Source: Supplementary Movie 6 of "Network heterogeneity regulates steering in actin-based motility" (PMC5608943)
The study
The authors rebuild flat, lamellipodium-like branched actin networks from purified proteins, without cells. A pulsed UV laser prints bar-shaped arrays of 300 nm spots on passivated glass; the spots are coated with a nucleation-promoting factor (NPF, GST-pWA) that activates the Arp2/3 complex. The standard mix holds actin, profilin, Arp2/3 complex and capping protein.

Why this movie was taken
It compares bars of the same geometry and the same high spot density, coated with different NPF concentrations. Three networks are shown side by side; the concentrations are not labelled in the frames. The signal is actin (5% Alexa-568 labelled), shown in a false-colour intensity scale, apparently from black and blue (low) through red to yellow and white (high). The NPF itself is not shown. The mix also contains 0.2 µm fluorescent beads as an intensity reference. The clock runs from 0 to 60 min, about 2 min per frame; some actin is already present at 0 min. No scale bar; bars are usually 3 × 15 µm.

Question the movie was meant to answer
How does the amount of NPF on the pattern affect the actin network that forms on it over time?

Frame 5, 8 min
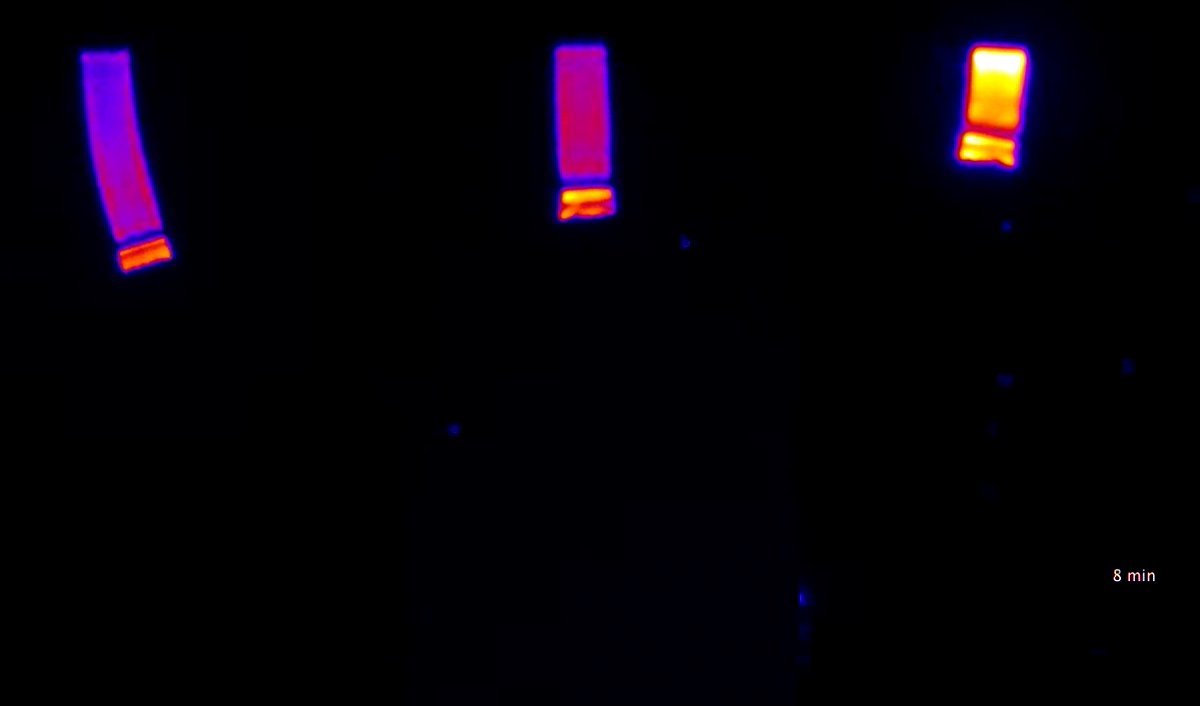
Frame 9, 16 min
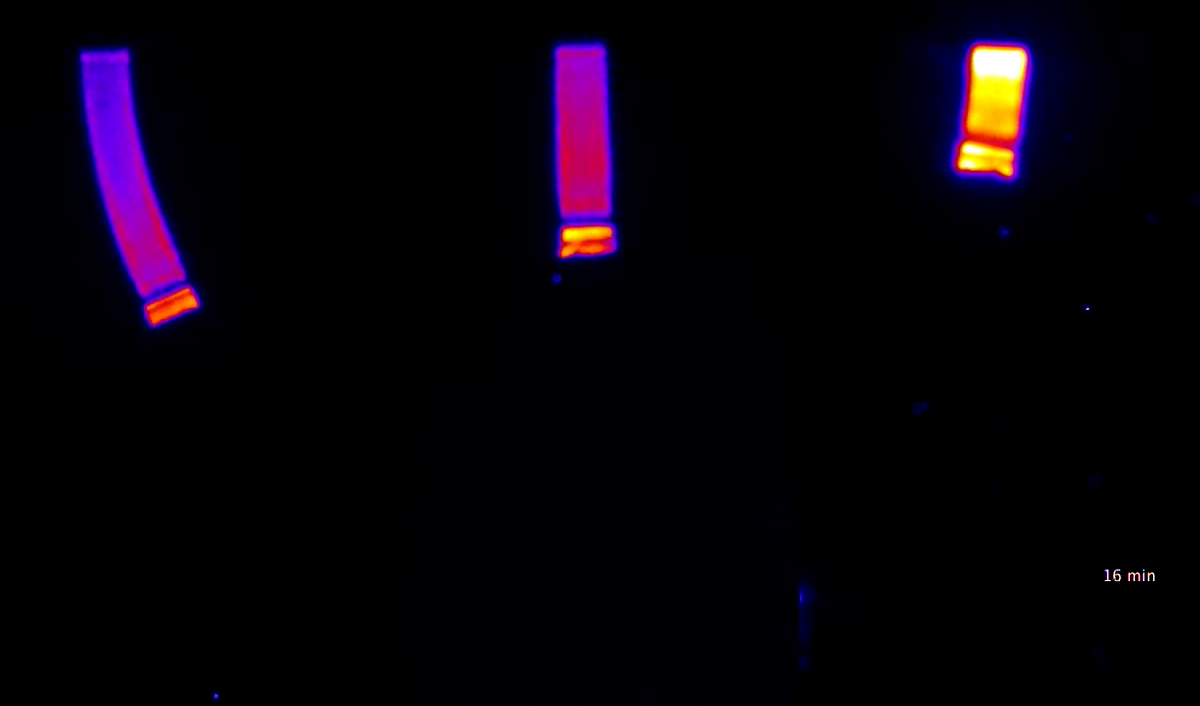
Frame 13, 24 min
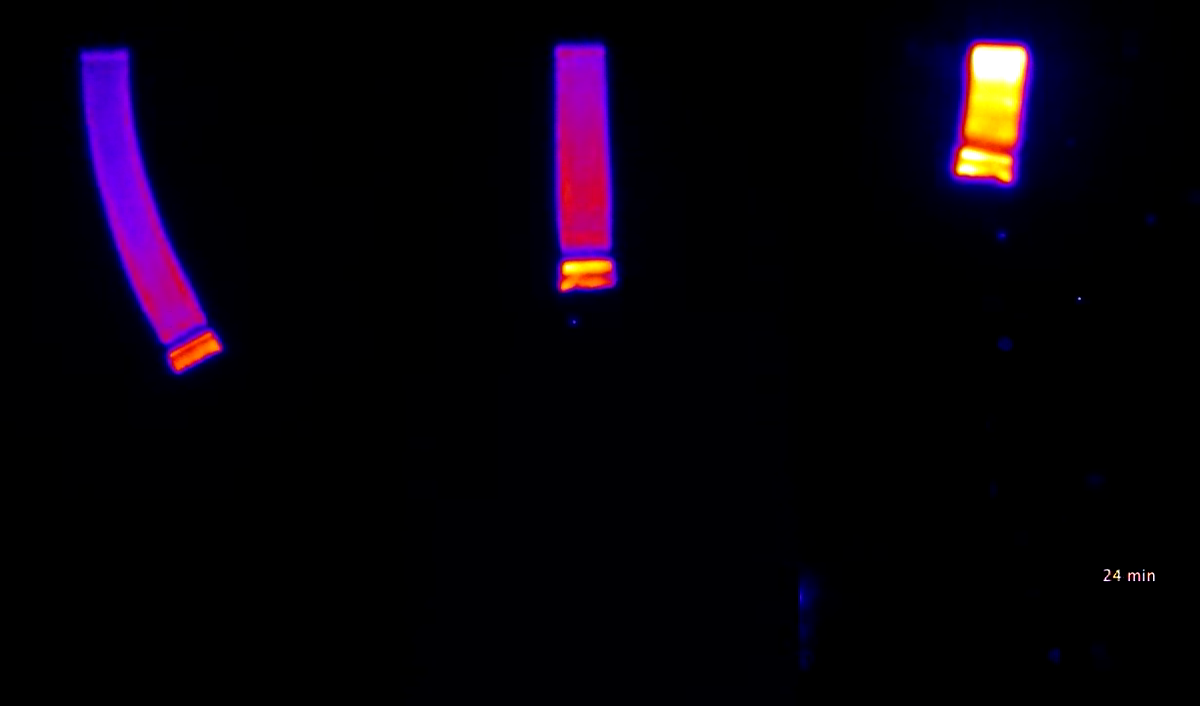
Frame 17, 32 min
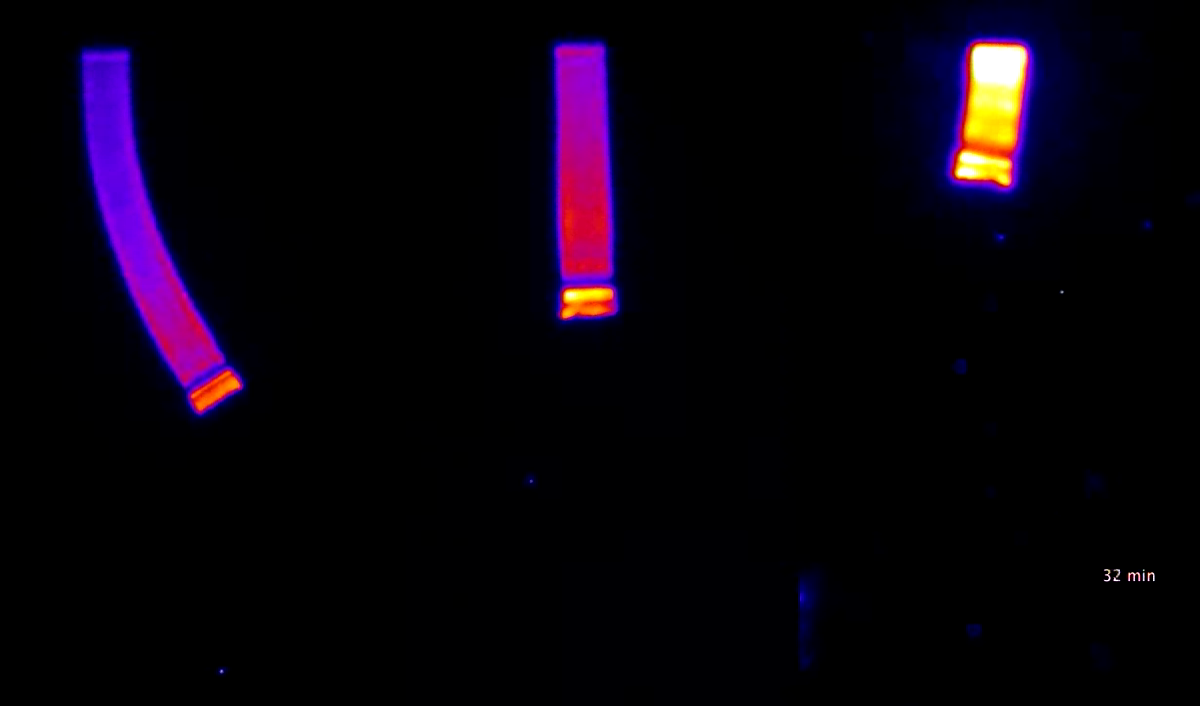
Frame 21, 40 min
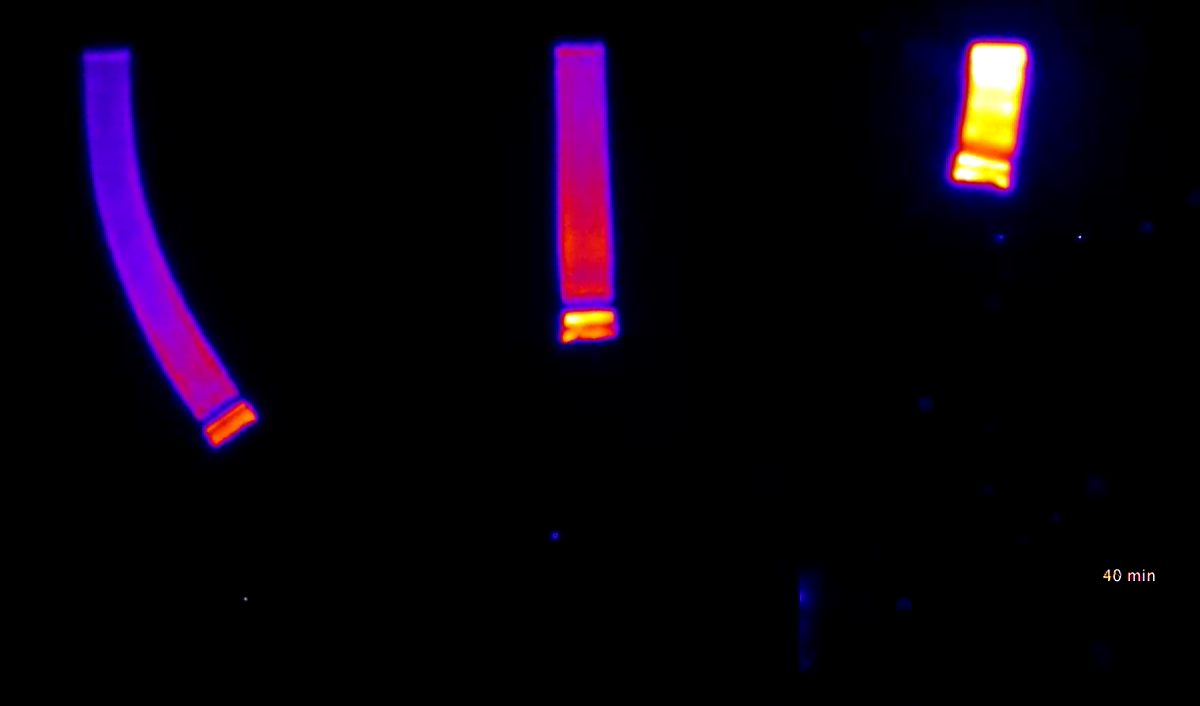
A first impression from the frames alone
Old actin gains signal far from the NPF in the middle network but barely in the first. Frames: as the middle sheet moves outward its older part brightens steadily, and its end block also looks brighter late. The first network's older part changes little and its block stays about the same. Expectation: capped network away from the NPF should hold or lose signal through bleaching. Inference: some barbed ends may stay uncapped, Arp2/3 or NPF carried away with the network may keep branching, or the sheet may compact or thicken. The steady first block argues against a general lamp or gain drift if the panels share settings, which is not stated.

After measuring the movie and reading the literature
Old actin brightens, but whole network does too
In one of three actin networks in this movie the old part clearly brightens, by about 26-31% in 50 minutes, but the young part brightens just as much, so the signal does not show actin being added specifically to old network and a brightness drift of that panel could explain it.

A flat actin sheet grows from a printed bar coated with nucleation-promoting factor. New network forms at the fixed bar and pushes older network outward, so the free end is oldest. The first reader saw old actin far from the bar brighten in the middle network but barely in the first, and suspected filaments still growing there.

First, what could not be tested. There is one network per coating level, no raw data, and the beads meant as an intensity reference were too few and too defocused to use. The cause of the brightening is therefore untested.

I converted the colours to intensity and followed material at fixed distance from the free tip. The middle network does brighten: 26-31% in the older sheet and about 27% in the end block, frames 6 to 31. Its width and the place of the dark gap hold, so it is not squeezed in the plane. The first network's sheet also gains, 11-17%; its block gains 4-10% by one method and loses 2.5% by another.

The correction concerns place. In the middle network young material gains as much as old, or slightly more. Its far end looks special partly because the earliest network was brighter from the start.

A shared gain suggests imaging. In Movie 3, two networks in one panel fluctuate together in 2 of 2 panels (r = 0.84, 0.95) and not across panels. In Movie 8 left, a whole network dims by 23% and recovers within neighbouring frames. All 9 networks tracked in four other movies end brighter, but by 3 to about 30% in the same published mix. In the main movie first and middle panels share no fluctuation, so the first block does not rule out drift in the middle.

Several measurements do not fit a simple panel-wide factor. The middle rise is smooth and partly additive. Block and sheet of the first network gain unequally. Halves of the third network do not fluctuate together (r = -0.2), and gain slows as growth slows. These leave room for real accumulation, though not for accumulation only in old network.

Against accumulation, Supplementary Fig. 1b shows late green actin only in the new zone, with a sharp border at 48 min; faint addition could be missed.

The paper plots no old material over time. A later paper on this system says density along such networks changes only slightly. My judgement: brightening confirmed in one network, selectivity for old actin rejected there, brightness drift about 50%, internal growth about 30%.

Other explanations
1. Actin added throughout the network (uncapping and regrowth, carried Arp2/3 or NPF), about 30%. For: sheet gain larger in middle than first; gain slows as growth slows (middle 1.16 to 0.79%/step as growth falls 9.0 to 3.8 px/step; third 0.93 to 0.42 as growth falls 2.2 to 0.2; step correlations 0.17, 0.36, 0.53); gain partly additive. Against: Supplementary Fig. 1b, late green actin is seen only in the proximal zone with a sharp border at 48 min and no visible green in old red network (a weak signal could be hidden); only +3 to +11% in 6 of 9 other networks. It would not be selective for old material.
2. Thickening, settling or focus, about 15%. For: widefield x20 dry imaging. Against: constant width, rising cross-section sums; swelling alone adds no fluorophore. Sheet height was not measurable.
3. Colour-table error, about 5%: can distort size, but greyscale Movie 1 also shows +27%.
4. In-plane compaction: not supported for the middle network, 1 of 1 (constant width and gap-to-tip distance).

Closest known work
PMC6417862 (opened by passages; same kind of patterned network): without ADF/cofilin networks 'elongated steadily and did not disassemble - actin density along the networks changed only slightly'. Same system; it describes density along the network, not material points over time in the passages read. PMC5608943 (source, opened): new actin is placed near the bar by two colours. What is left as new is only a measured whole-network brightening of unsettled cause. PMC10152149, PMC9252579, PMC8429771: search abstracts only, not opened.

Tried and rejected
Beads as lamp reference: few, moving, defocused, compression-affected; not usable. Background as reference: clipped near zero in the main movie. Debris ring in Movie 3 rises 33 to 37 but may bind actin. First run of the upper-right Movie 3 patch lost track (correlation 0.54); redone at 0.999, +9%. Frame-1 straightening of the first network failed near the tip, so its frame-1 values are not used. Literature searches gave no direct match. Corrected on review: the two greyscale movies are Supplementary Movies 1 and 3.

